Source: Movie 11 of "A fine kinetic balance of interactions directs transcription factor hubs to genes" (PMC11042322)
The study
The authors use live light-sheet imaging, single-molecule tracking and genomics in early Drosophila embryos to ask how the DNA-binding domain and the intrinsically disordered regions (IDRs) of Zelda contribute to its local high-concentration accumulations ("hubs") in nuclei.

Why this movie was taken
It is one of a set of long recordings of different Zelda forms. The embryo is heterozygous for ΔIDR, a Zelda reduced to its DNA-binding domain (zinc fingers 3–6) and tagged with mNeonGreen (green, reports where the truncated protein is); a wild-type Zelda copy is also present. Single panel, 3D volume rendering from a lattice light-sheet microscope; volumes are 18.9 µm deep with planes 0.3 µm apart. The caption says the recording covers nuclear cycles 12–14. Printed clock runs from 0:00:00 to 1:21:07 (h:min:s). Scale bar 5 µm.

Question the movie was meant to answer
How is Zelda lacking its disordered regions distributed in the embryo's nuclei, and does that distribution change over time within and between nuclear cycles?

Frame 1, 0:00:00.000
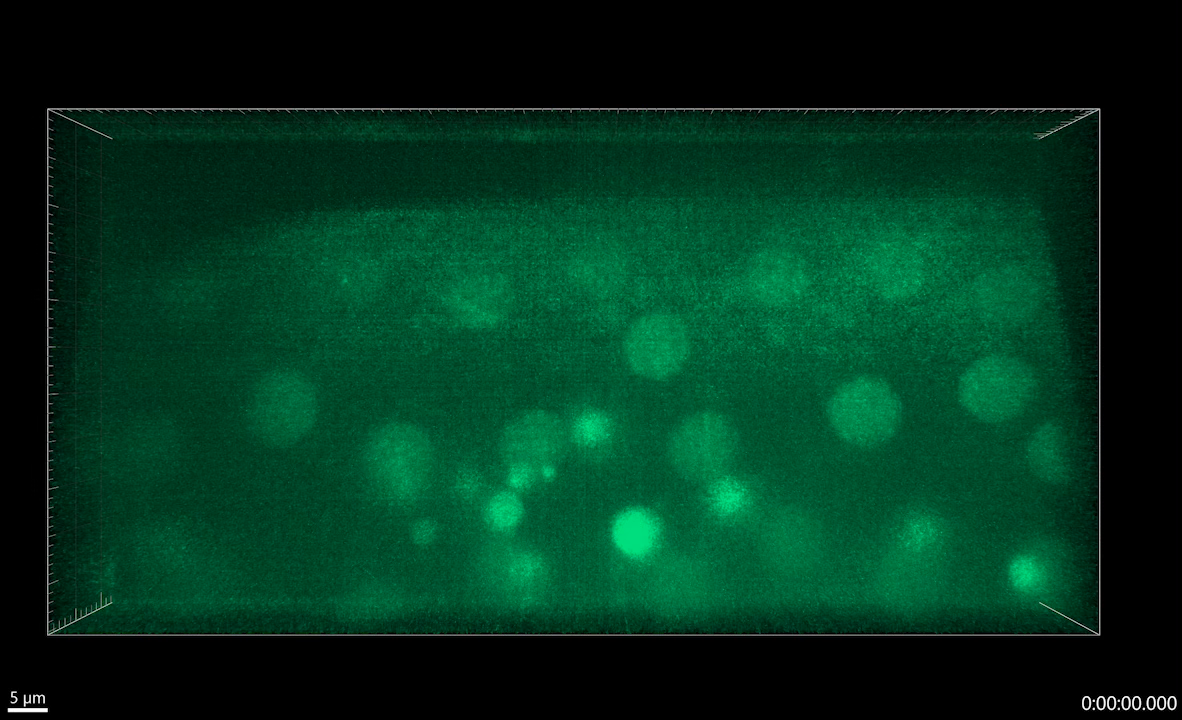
This is a syncytial fly embryo, where nuclei share one cytoplasm beneath the surface and divide in rapid, near-synchronous cycles of S phase and mitosis before cells form in cycle 14. Maternally supplied Zelda is a pioneer factor: its zinc fingers bind short DNA motifs, helping to open chromatin and prime the genome for activation. In other work, full-length Zelda gathers in short-lived hubs, loads into nuclei at the end of each mitosis and leaves them by the end of the next prophase (PMC6307861). Here the tagged protein keeps only zinc fingers 3–6, so mNeonGreen tests what DNA binding achieves without the disordered regions. A wild-type Zelda copy is also present, and could support normal development, compete for sites or recruit the fragment to its own hubs.

The nuclei look interphase-like: they are round, about 8–9 µm across and widely spaced, with no condensed chromosomes evident. They lie roughly 14 µm apart, at about 3 per 1,000 µm². That is less than half the density of cycle 12 nuclei in the study's other recordings, so this is probably cycle 11, one cycle earlier than the caption's range. ΔIDR is enriched in nuclei over the cytoplasm, so the fragment still enters or is retained, but the contrast is modest and much protein seems to remain outside. Within each nucleus it looks nearly even, without distinct hubs, though small or brief ones could be lost in this rendering. The brighter, compact spheres, of very unequal size, are probably autofluorescent yolk granules rather than Zelda accumulations.

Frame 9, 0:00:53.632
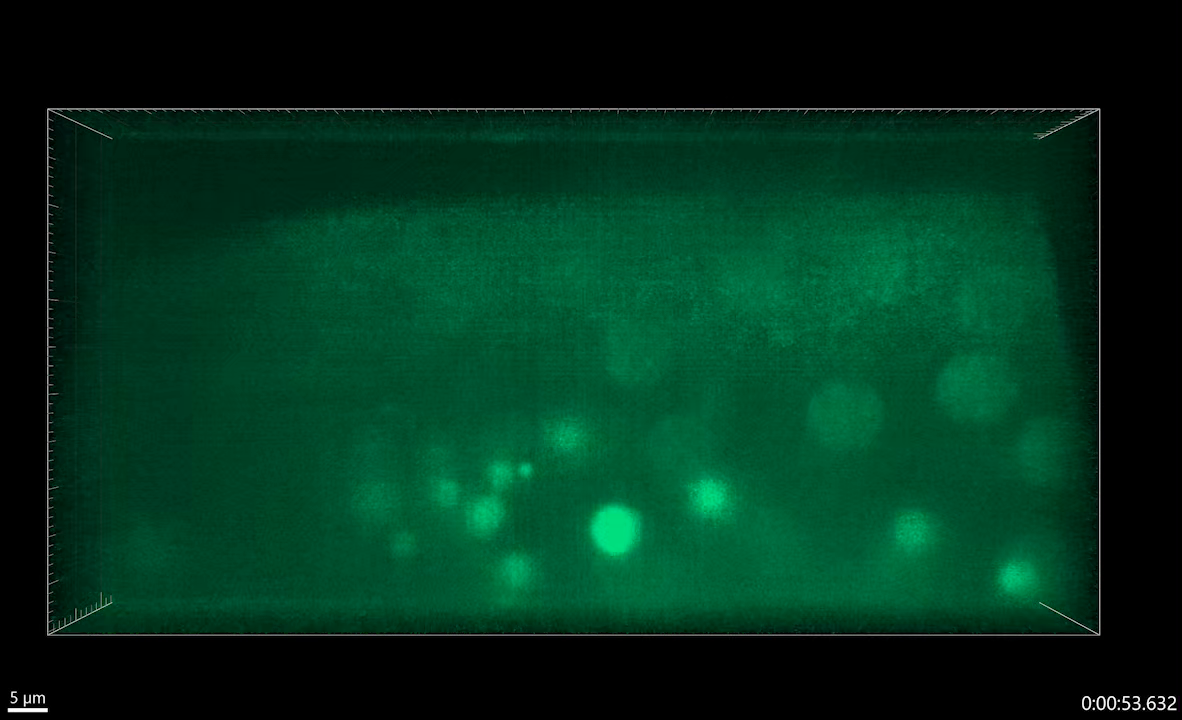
The nuclei are entering mitosis as a wave, and ΔIDR is escaping into the shared cytoplasm as their envelopes become permeable. Nuclei toward one end of the field dimmed first, within about 27 s; by 54 s most have nearly vanished, while those at the opposite end remain as faint, round discs. That order fits a Cdk1-driven mitotic wave, known from other work to cross the syncytium at a few micrometres per second. The loss is unlikely to be bleaching, because the neighbouring bright spheres persist. Their indifference to the nuclear cycle also supports yolk rather than Zelda.

No chromosome-shaped signal remains where nuclei fade, so the zinc fingers alone do not visibly hold much protein on condensing chromatin. Full-length Zelda also leaves mitotic chromosomes in other work, so this release probably does not require the disordered regions. The first frame therefore caught nuclei late in interphase or already in prophase.

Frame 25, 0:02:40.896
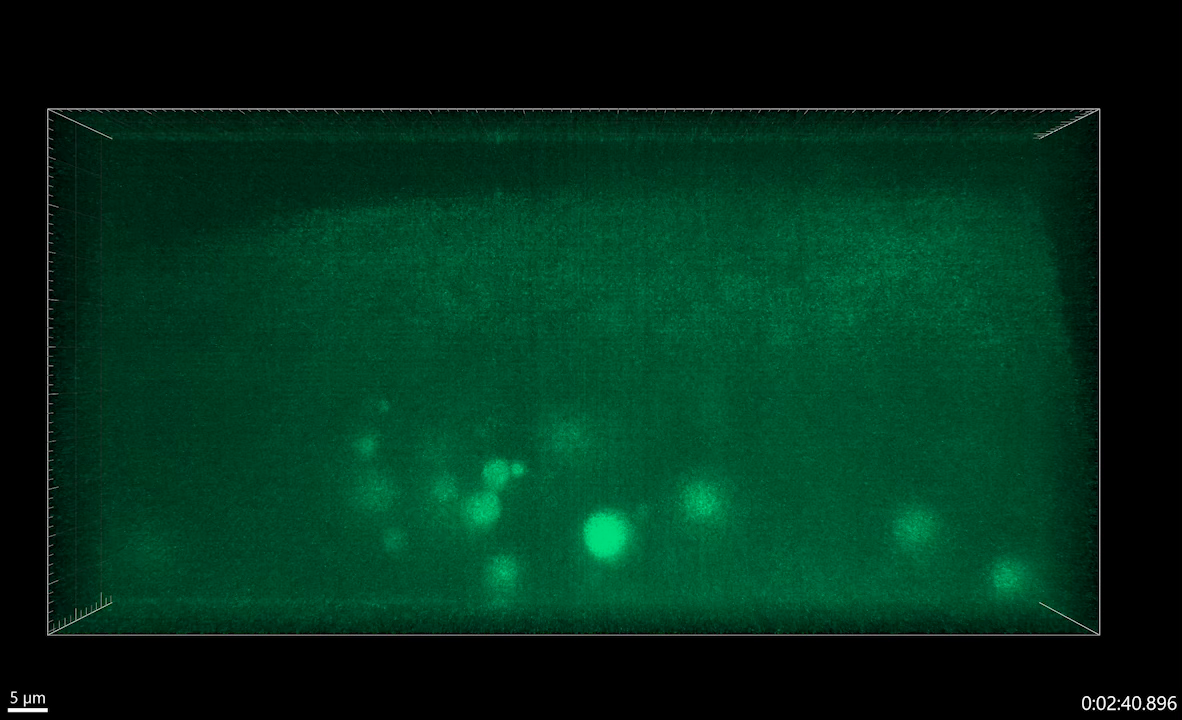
The whole field is now in mitosis, with ΔIDR mixed through the shared cytoplasm. The last round nuclei, at the late end of the wave, lost their signal by 1:20, within another 27 s, and no nucleus has regained it by 2:41. Loss therefore swept the field in under about 80 s, while the diffuse state has already lasted at least as long, consistent with metaphase or anaphase, though the stage cannot be read without a chromosome or spindle marker.

Through this window no plates or separating chromosome pairs stand out, strengthening the earlier inference that zinc fingers 3–6 alone do not visibly concentrate on mitotic chromatin. Weak or brief binding could still hide beneath the cytoplasmic signal. In fly embryos, envelopes open mainly near the spindle poles, and import resumes as they reseal; ΔIDR probably must wait for that step.

The presumed yolk granules persist, and a few small ones come into view, probably carried in by slight cytoplasmic movement.

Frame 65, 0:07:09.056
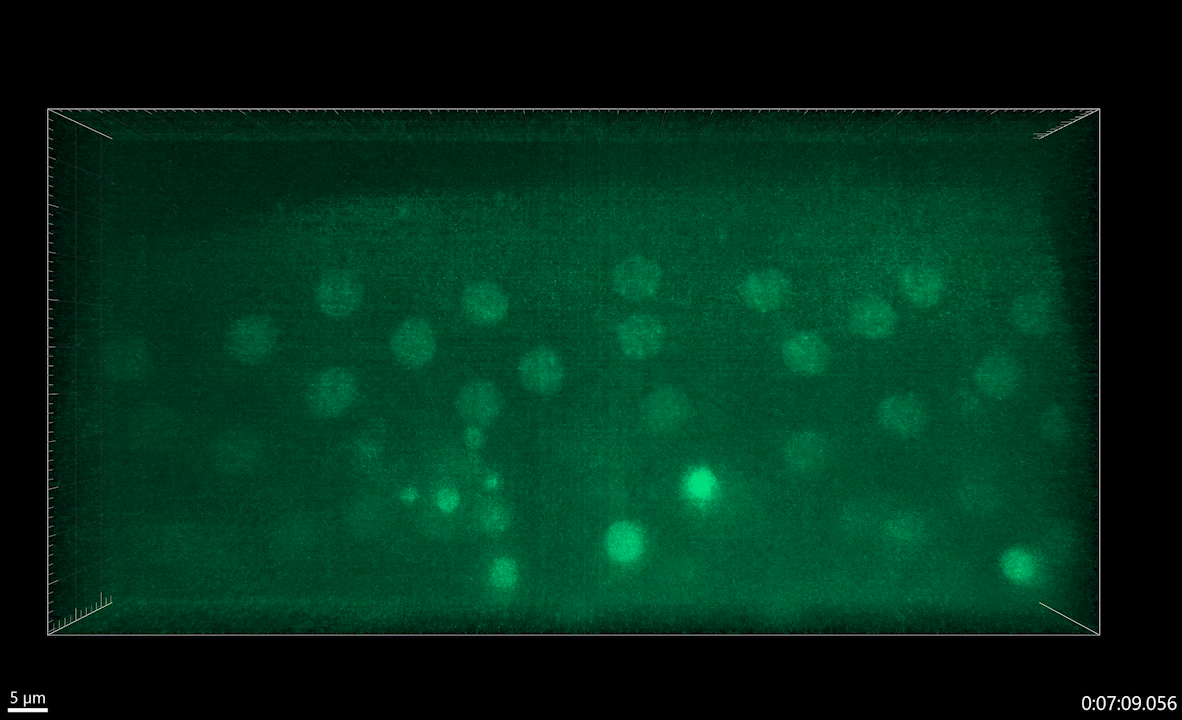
The embryo has left mitosis, and daughter nuclei are reimporting ΔIDR as their envelopes reseal. No nucleus is visible at 4:55; the first faint discs appear by about 5:25, cover the field by 5:48 and brighten steadily to 7:09. Each nucleus thus lacked visible enrichment for about 4.5 to 5 minutes, a plausible syncytial mitosis. Recovery over more than a minute is more gradual than the loss in each nucleus, as expected if protein must be pumped through pores or trapped by binding, rather than simply spilling out.

The new nuclei swell from roughly 4–5 to about 6 µm, smaller than their predecessors and more closely packed, consistent with early cycle 12 if the movie began in cycle 11. Swelling while brightening means import outpaces dilution, so the disordered regions are not required for re-entry.

The nuclei look faintly mottled, but no discrete, persistent hubs stand out; the mottling could be chromatin texture or noise.

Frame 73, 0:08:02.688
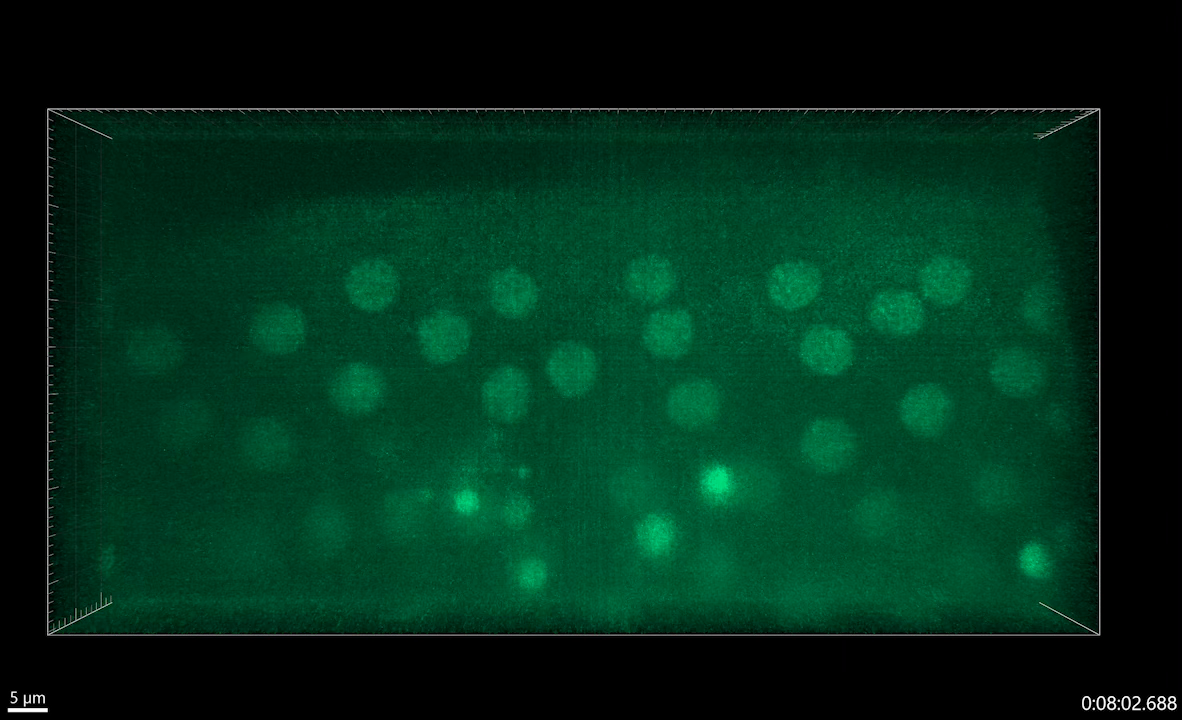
The daughter nuclei are still loading ΔIDR and expanding as they settle into interphase. Over 54 s they widen from about 6 to 6.5–7 µm, roughly a 1.3- to 1.5-fold gain in volume if spherical, yet the signal inside holds or rises slightly. Each nucleus must therefore have gained protein, so net import continues, probably alongside chromatin decondensation and the start of S phase. Fainter nuclei near the yolk granules also become easier to see, either because they are filling too or because they are moving into better view.

Inside the nuclei, the earlier mottling becomes finer and more even instead of sharpening into foci. That favours transient chromatin texture or noise over growing hubs, although brief or small hubs remain possible.

Nuclei and yolk granules drift the same way by about 2–4 µm, more at one end of the field than the other. This suggests flow of the shared cytoplasm, as known after syncytial mitoses, though some whole-embryo movement could contribute.

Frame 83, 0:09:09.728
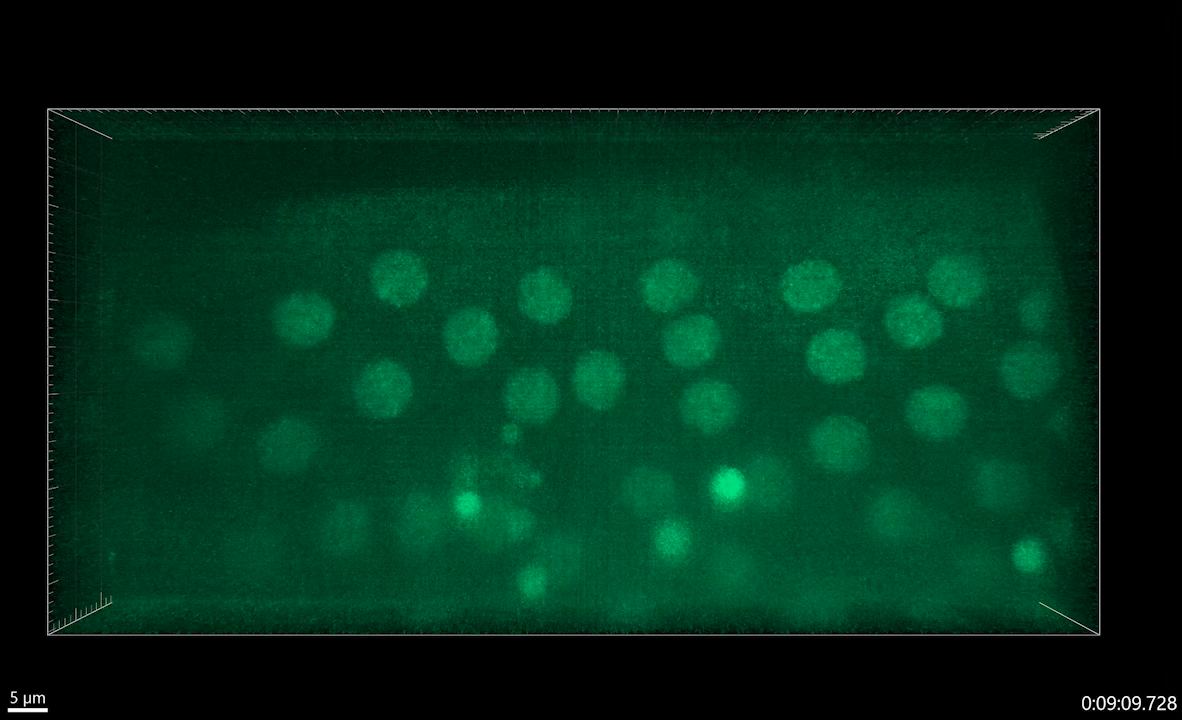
The nuclei are still growing into interphase, and ΔIDR keeps pace with the added volume. Most widen by about 10% in 67 s, to roughly 7–7.5 µm. That is about a one-third gain in volume if they are spherical, with no clear dilution of the signal inside. Net import probably continues, though growth looks slower than in the previous minute, as if the nuclei are approaching a plateau. Fainter nuclei among the yolk granules also stand out better, as expected if they are filling too, though a change in depth could contribute.

Within each nucleus ΔIDR remains finely grained and nearly even. As more protein accumulates, no lasting foci emerge, so rising amount alone does not visibly produce hubs.

Nuclei at the trailing end drift about 3.5–4 µm, those at the opposite end only 1–2 µm, slightly closing their spacing. Some yolk granules barely move and one shifts slightly the other way. This weakens whole-embryo movement as the explanation and favours flow of the cortical cytoplasm relative to the deeper yolk.

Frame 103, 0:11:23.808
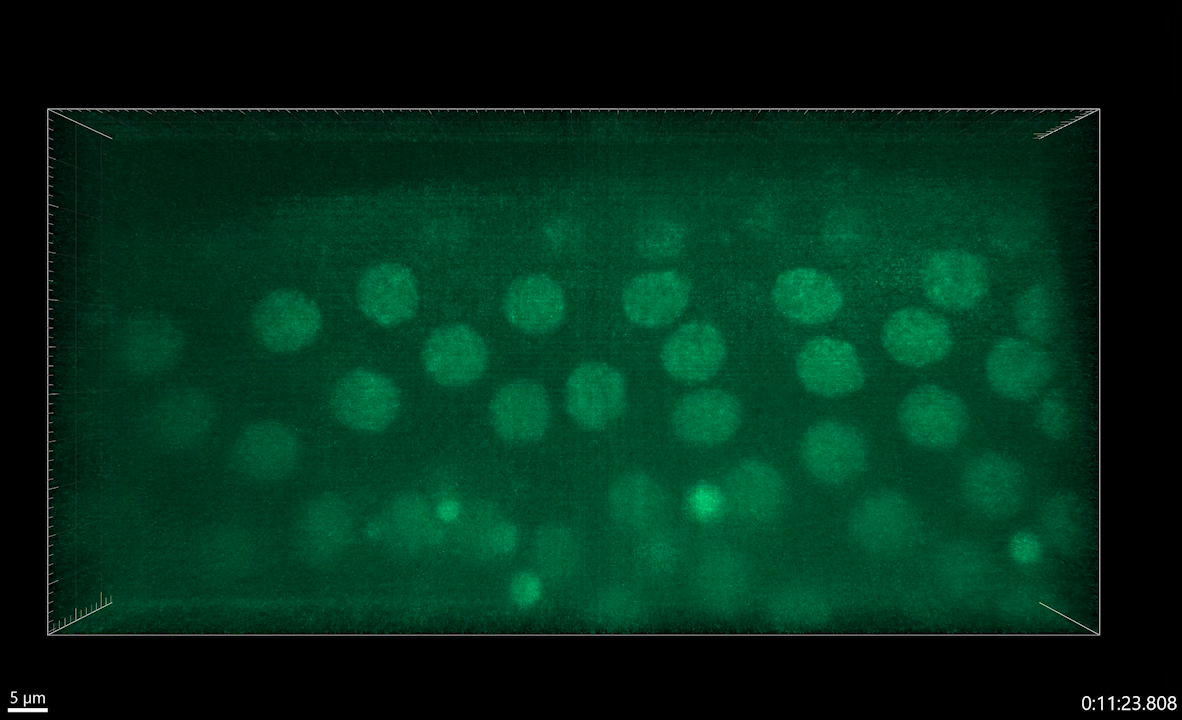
The nuclei are well into interphase, and their growth is slowing. Most widen by a further 10% or so, to roughly 8 µm, but this takes 134 s, about half the earlier rate. ΔIDR inside stays about as bright, so each nucleus still gains protein: import probably continues, now settling toward balance with export as expansion slows.

The mottle remains fine and changing, and no focus clearly persists within a nucleus, about six minutes after re-entry. That alone does not show that DNA binding fails to build hubs: full-length Zelda's hubs are themselves dynamic and short-lived in other work (PMC6307861), so a lasting focus would not be expected even with the disordered regions present. The safer reading is that any ΔIDR accumulations at this stage are too small, weak or brief to stand out here.

Several yolk granules fade or disappear while the nuclei do not, and faint nuclei emerge along one margin. Granules are probably sinking away from the cortex, or the embryo is shifting in depth relative to the imaged volume. Many granules now drift 1–3 µm with neighbouring nuclei, so my earlier case against whole-embryo movement is weaker.

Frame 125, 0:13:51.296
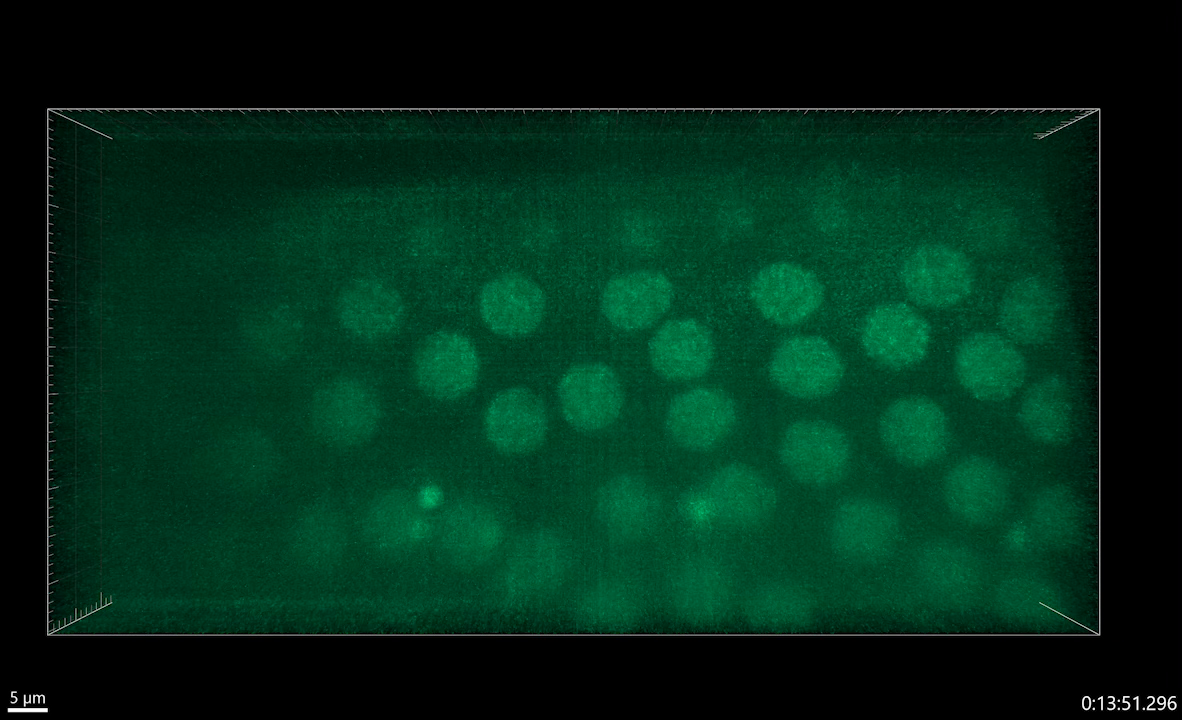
The nuclei across most of the field are at nearly full interphase size, about eight minutes after ΔIDR became visible in them again, but the next mitotic wave is already starting at one end. Most nuclei widen by only about 5% in 147 s, to roughly 8.5–9 µm, with the signal inside almost steady, so import and export are probably close to balance. Fine specks flicker within some nuclei, but none clearly persists, so late interphase has not brought visible stable hubs.

At one end, nuclei fade in sequence from the margin inward, those nearest the margin having lost half their signal by about 13:30, and several farther in dim noticeably in the last 27 s with little sideways movement. The cytoplasm between them does not dim with them, which favours ΔIDR leaking out as envelopes become permeable over tilting or sinking of the embryo. Some yolk granules elsewhere do fade or vanish, so a small change in depth may be happening as well. The mitotic reading predicts that nuclei farther in will lose their signal over the next minute or two while their cytoplasm stays bright.

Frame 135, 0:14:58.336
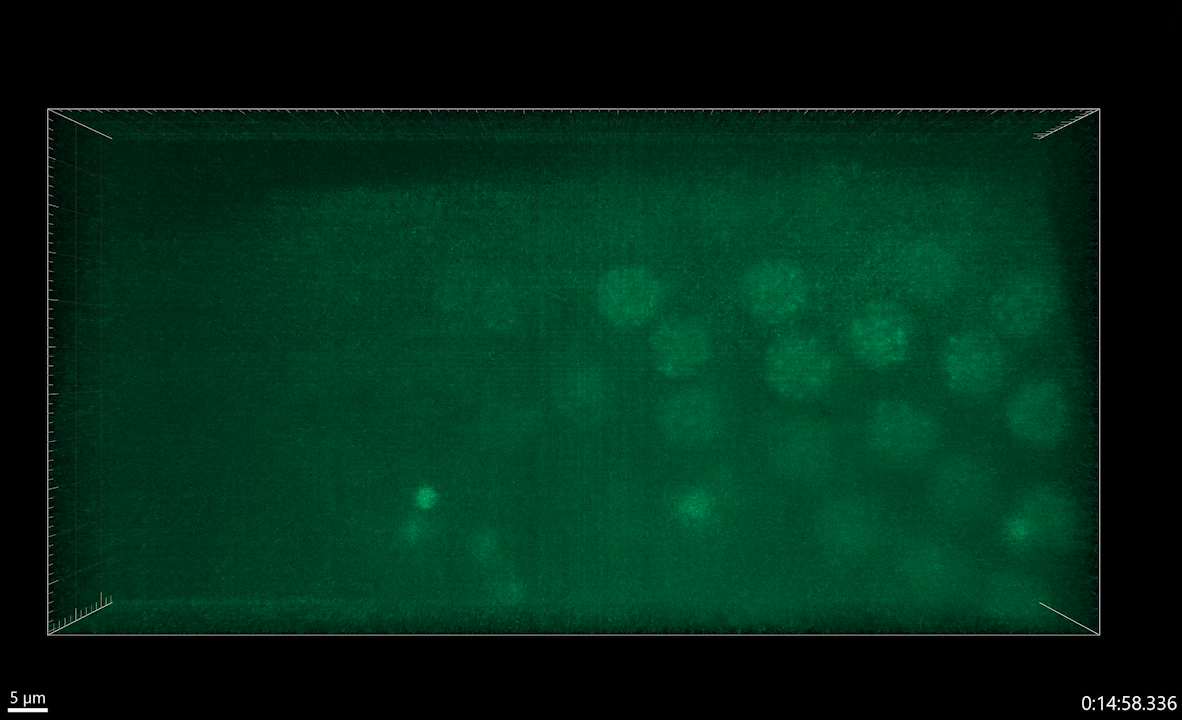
The embryo is entering its next mitosis, and ΔIDR is spilling from nuclei as a wave crosses the field. Nuclei farther in go from bright to nearly lost within about 40 s and hardly move, while the cytoplasm around them holds or turns slightly brighter and neighbouring yolk granules persist. Envelope opening explains this better than tilting or sinking.

The front enters from the same end as the previous wave and runs obliquely, reaching mid-field and some nuclei along one side while those at the far end still hold protein. It advances at roughly 1–1.5 µm/s, slower than the 2–3 µm/s of the previous wave, fitting the slowing of mitotic waves with successive cycles known from other work (PMC3813724). About 13 to 14 minutes separate the two waves. With nuclei about 10 µm apart, this is consistent with the end of cycle 12.

Nuclei not yet emptied look coarser, with brief specks, some at their edges. Prophase condensation could cause this, as could noise as signal falls; none clearly persists as a hub, and no chromosome-shaped signal is left behind.

